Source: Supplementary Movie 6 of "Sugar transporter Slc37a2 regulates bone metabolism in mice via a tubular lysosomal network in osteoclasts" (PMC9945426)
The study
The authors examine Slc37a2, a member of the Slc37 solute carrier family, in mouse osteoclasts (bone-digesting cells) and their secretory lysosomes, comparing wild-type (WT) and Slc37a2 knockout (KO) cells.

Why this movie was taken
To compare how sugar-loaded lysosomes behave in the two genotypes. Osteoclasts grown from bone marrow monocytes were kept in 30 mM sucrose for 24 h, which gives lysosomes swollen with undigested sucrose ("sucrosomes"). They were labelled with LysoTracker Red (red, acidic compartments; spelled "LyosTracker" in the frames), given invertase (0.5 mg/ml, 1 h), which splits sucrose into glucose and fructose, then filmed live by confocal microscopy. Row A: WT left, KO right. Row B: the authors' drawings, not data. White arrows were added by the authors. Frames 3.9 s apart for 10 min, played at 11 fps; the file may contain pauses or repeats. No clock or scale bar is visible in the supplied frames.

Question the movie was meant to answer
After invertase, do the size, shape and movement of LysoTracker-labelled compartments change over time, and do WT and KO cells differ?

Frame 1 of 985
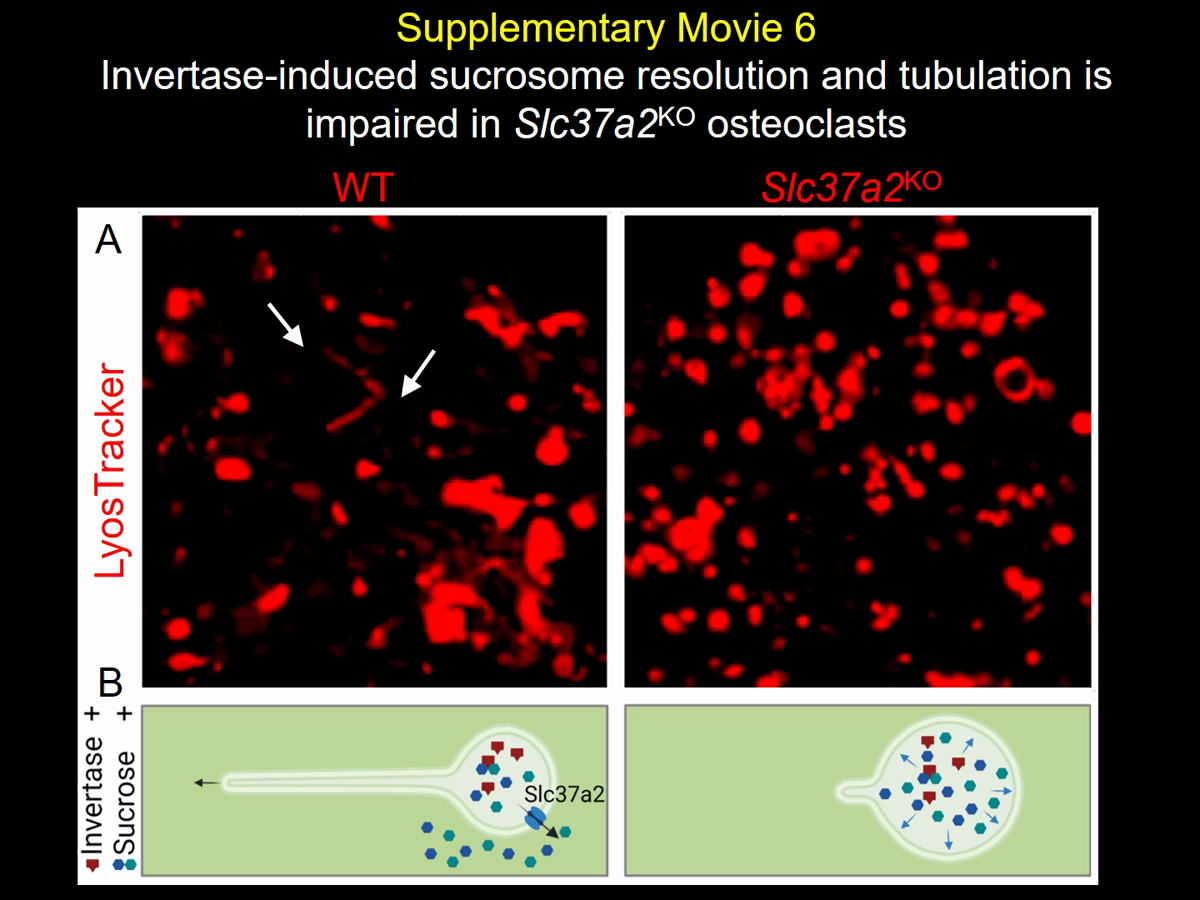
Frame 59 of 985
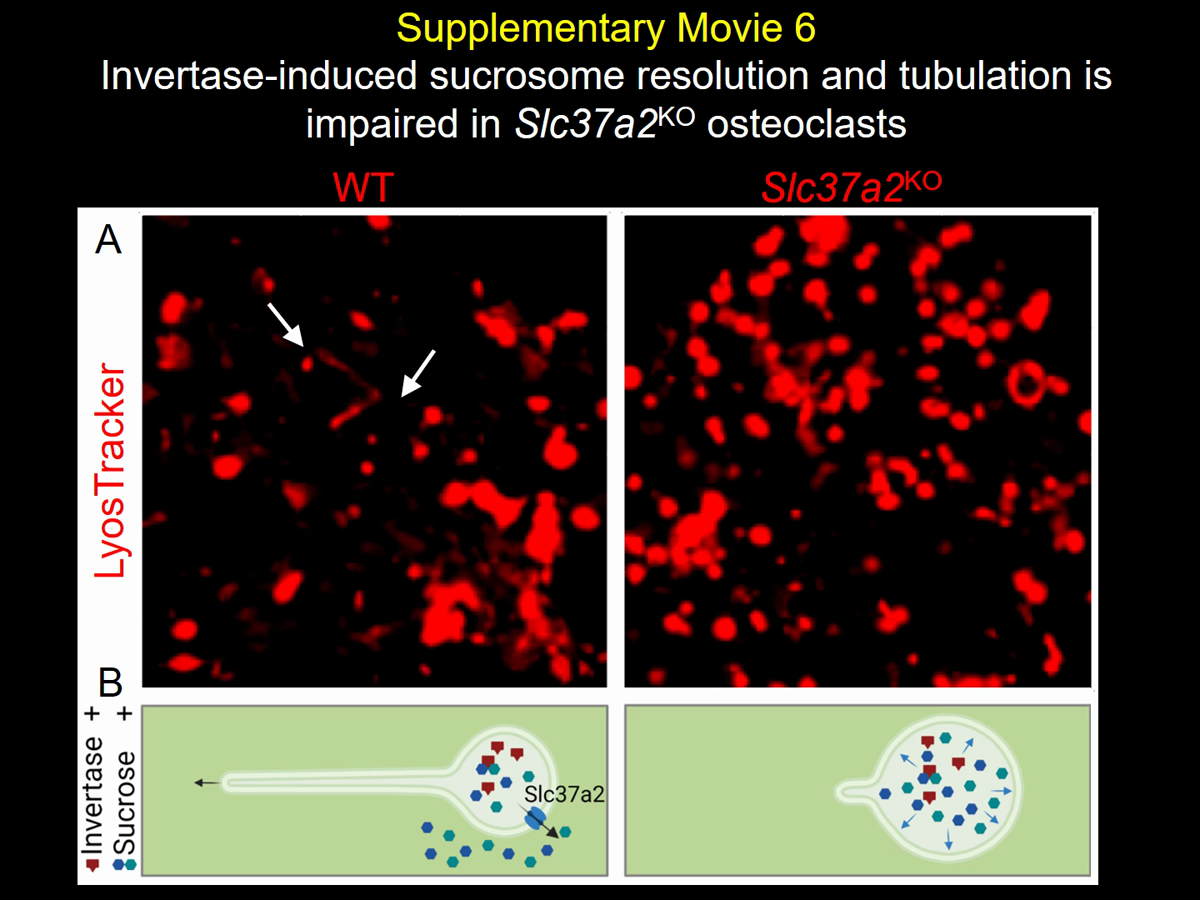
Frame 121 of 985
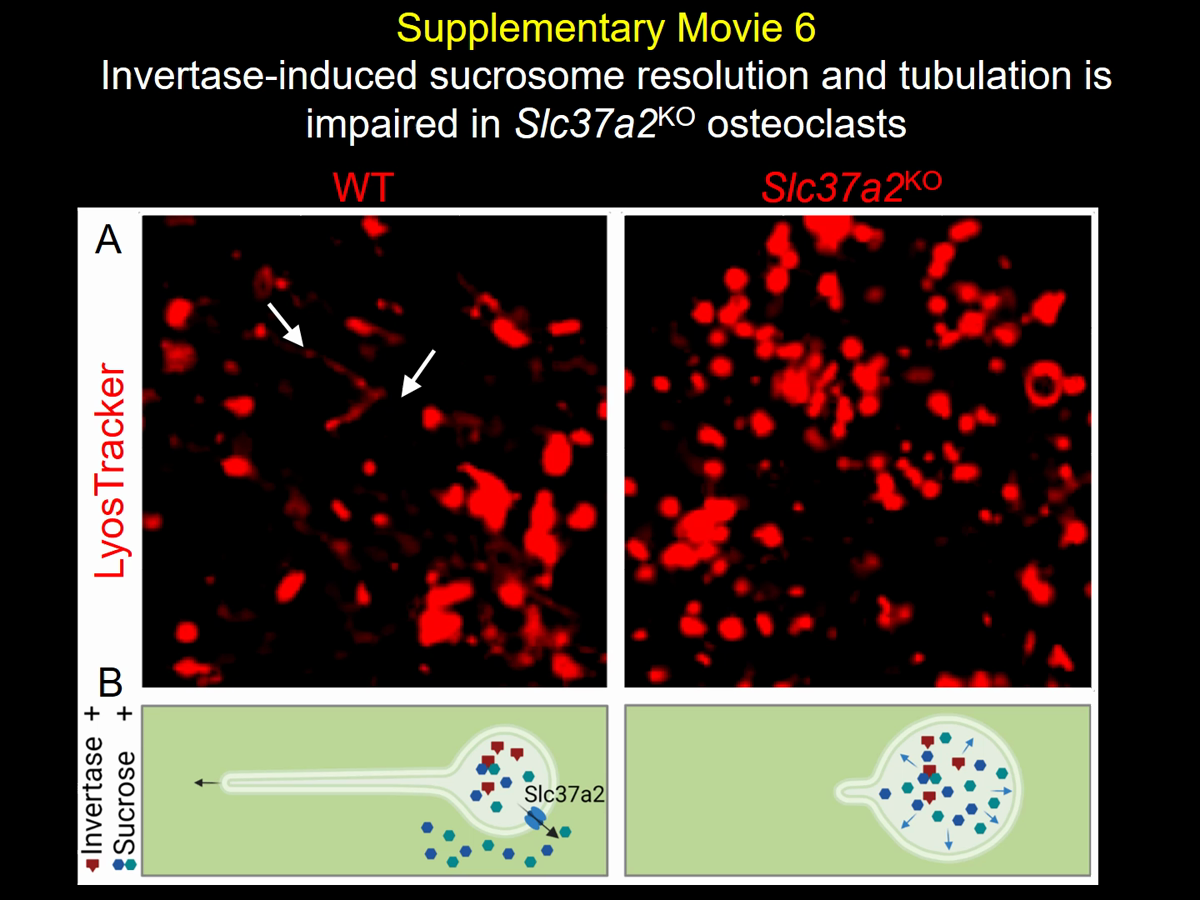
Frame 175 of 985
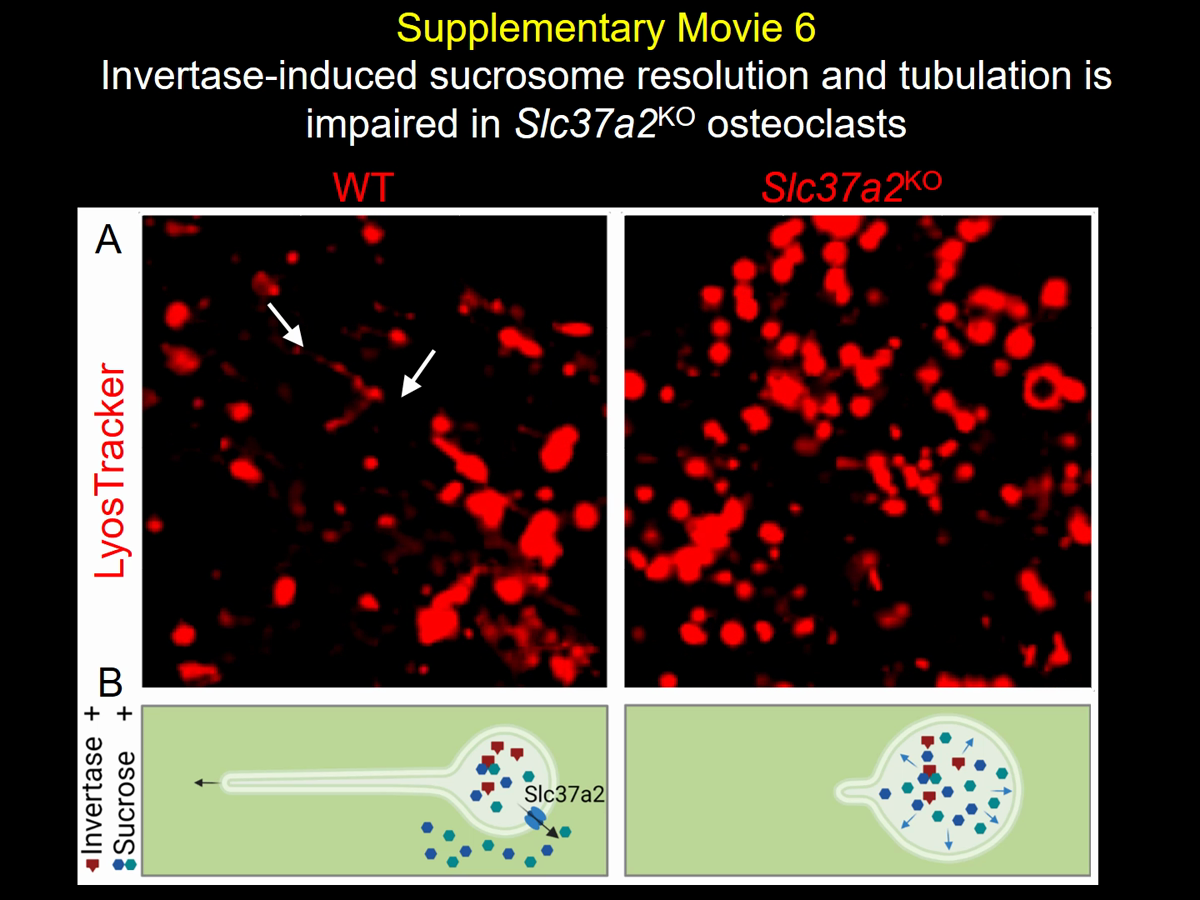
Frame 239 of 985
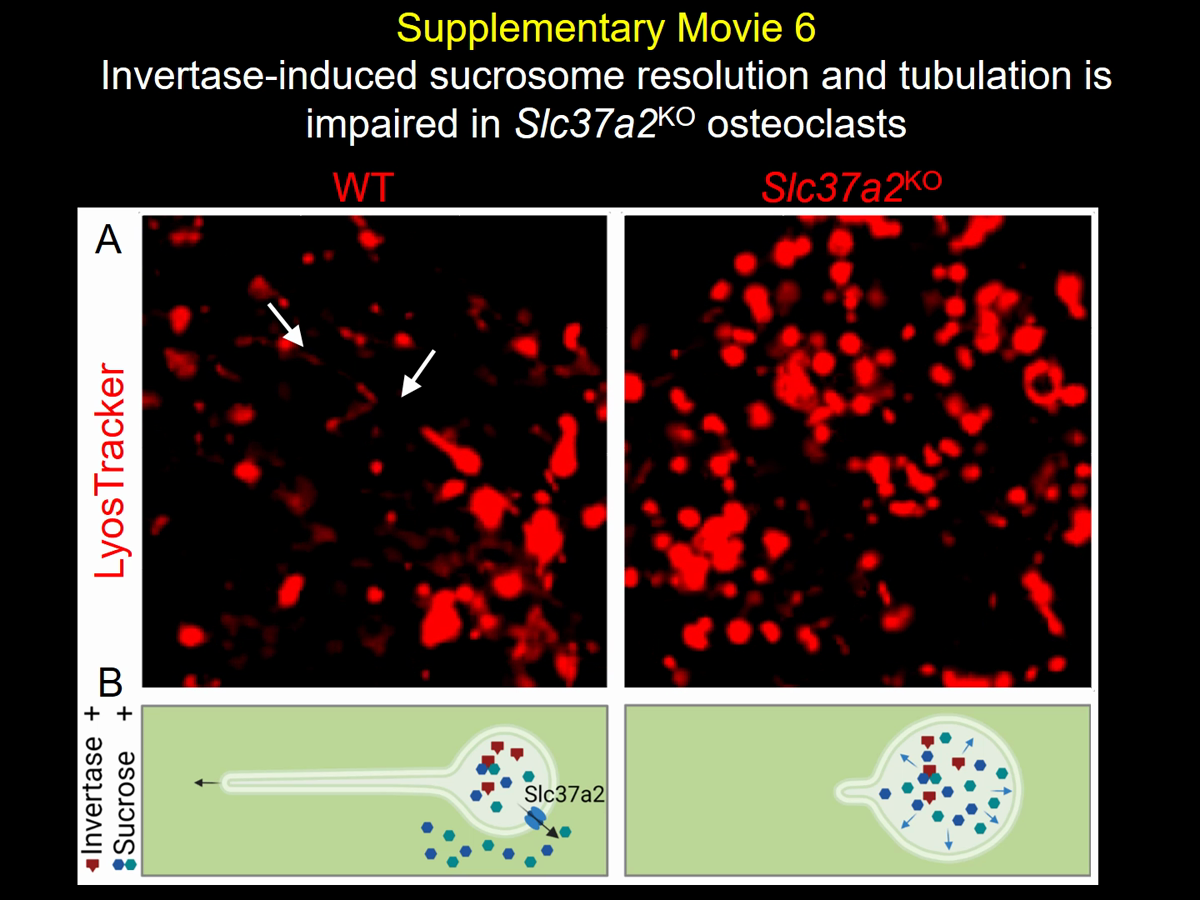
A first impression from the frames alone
KO compartments look fuller and rounder after filming starts, and the replay resets this. In the frames, KO bodies at frame 1 and at the replayed start (935) look smaller and more separate than at about frames 113-401. The rim of the dark-centred compartment also looks thicker around frames 197-282. Splitting each sucrose into two sugars raises the osmotic load, so a lysosome that cannot export them should swell further after invertase. If this is swelling, the KO phenotype would be worsening over time and not only failing to recover, which the notes do not consider. Inference only: dye accumulation, focal change, crowding and a saturated display could produce the same look.

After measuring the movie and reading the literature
Knockout lysosomes look slightly larger early in filming
In one movie of cells lacking the sugar carrier Slc37a2, 22 of 29 tracked acid compartments looked slightly larger by the end of the first eighth of filming, but single compartments did not clearly keep growing, and whether they truly swelled was not tested.

Do lysosomes without Slc37a2 keep swelling while filmed after invertase? The tests that would settle it, a membrane marker, focus in 3D, unsaturated data and sugar controls, are not in the supplied movies. There is one knockout field and one wild-type field, so what follows describes those two only.

The early change is there. Over frames 1-121, 22 of 29 knockout tracks gained fitted radius, by about 4%, against 3 of 10 wild-type tracks; the groups differ at p=0.007. Fitted brightness was flat, and 12 of 15 tracks without abrupt jumps still rose. The method finds visible shrinkage: 7 of 8 long wild-type tracks from frame 1 became smaller.

Continued growth is not shown. Later windows were flat or slightly negative; of five long knockout tracks starting at frame 113 or later, three rose and two fell. The replay is confirmed: frame 935 repeats frame 1.

I first read the fall in the fixed view, from 14.0% of area back to 10.5%, as recovery. That was too broad. The cell drifts about 92 pixels right. Following it, area goes 10.4%, 14.2%, 12.6%, so over half the gain remains. Object number does not rise there, which removes recruitment of bodies as the main cause. Median object size nearly returns, so the lasting excess lies mostly in joined objects. Untracked median radius is, if anything, higher at the end, without significance.

Other measurements count against swelling. The single ringed compartment keeps its ridge radius while its wall thickens and its hole narrows. Bodies are not rounder. Wild-type edges broaden with time, so the wild-type comparison may be affected by focus or brightness. Uniform gain and gross knockout defocus fit poorly.

Crowding with a slight axial shift remains my best single account, about 40%; true early swelling, about 30%; dye or pH, about 18%. None was tested directly. The other three movies opened contain no knockout or sucrose-loaded cells.

The source paper is the nearest work. It reports larger knockout lysosomes that invertase fails to resolve and proposes trapped sugar. Fig. 9d, from this field, shows fuller later insets, but Fig. 9 plots no size over time. Swelling after lost catabolite export is known, as is wild-type collapse after invertase. What is left is a small early rise in one field. The time axis is also uncertain: about 342 distinct frames do not fit 10 min at 3.9 s.

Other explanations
1) Early osmotic swelling from unexported glucose and fructose, about 30%. FOR: KO 22/29 up, WT 3/10 up, p=0.007, no fitted brightening. AGAINST: the 1 ring keeps its ridge radius and its hole shrinks; later growth is not shown in 5 later-starting long tracks (3 up, 2 down); invertase had already been present 1 h, so filming does not catch its onset; no control. 
2) Dye accumulation or pH change, about 18%. FOR: the rim brightens to clipping and thickens in place; a cell outside this treatment drifts +9%. AGAINST: amplitude flat in fits; one gain cannot match all levels (1.17 at 240 to 1.95 at 80). Clipping limits this test.
3) True fusion of neighbours, about 10%. FOR: some bodies appear to join; track 105 goes from radius 5.8 to 8.4 px with a broader edge. AGAINST: abrupt-jump tracks are not needed for the rise; fusion and overlap are not separable here.
4) Display or laser gain, or gross defocus, about 2%: edge gradient 29.3 to 29.9 (31.1 at 180-210) and edge width steady. Haze does rise briefly, 0.45 to 0.66 grey levels at frames 100-130, before returning to 0.46.

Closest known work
NEAREST: PMC9945426 (source, opened): same cells and field; KO lysosomes larger at steady state and unresolved after invertase, explained by failed sugar export. Left as new: only a small early within-movie rise in apparent radius in 1 KO field, opposite in direction to WT.
PMC9559593 (review, opened by passages): lysosomes swell osmotically when catabolite export is lost, including Spinster; same principle, no invertase time course in an exporter knockout in the passages read.
PMC5026700 (opened by passages): NRK sucrosomes tubulate and collapse after 0.5 mg/ml invertase; the wild-type direction.
PMC11151095 (opened by passages): NRK sucrosomes shrink by 2 h after invertase and their raised acidity reverses; relevant to shrinkage and the dye/pH rival.
The searches for a second, invertase-driven swelling phase returned no such report.

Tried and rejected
Full reset of size during the recording: rejected after drift-following analysis; the fixed-view fall is largely the cell leaving view. More bodies in the section as main cause: rejected, count flat. Uniform gain and gross defocus: poor fits. WT edge width broadens 4.2 to 5.1, so focus or brightness may change in WT and weaken the KO-WT contrast. Roundness: flat. Shrinkage signals against continued swelling: threshold area rates of KO tracks are -14% per 100 frames at 401-500 (p=0.005) and -16% at 800-933 (p=0.049), while fitted radius there is not significant except at one poorer blur setting (p=0.024). First radius-fit run returned nothing. LysoTracker light-artefact searches gave no direct test.

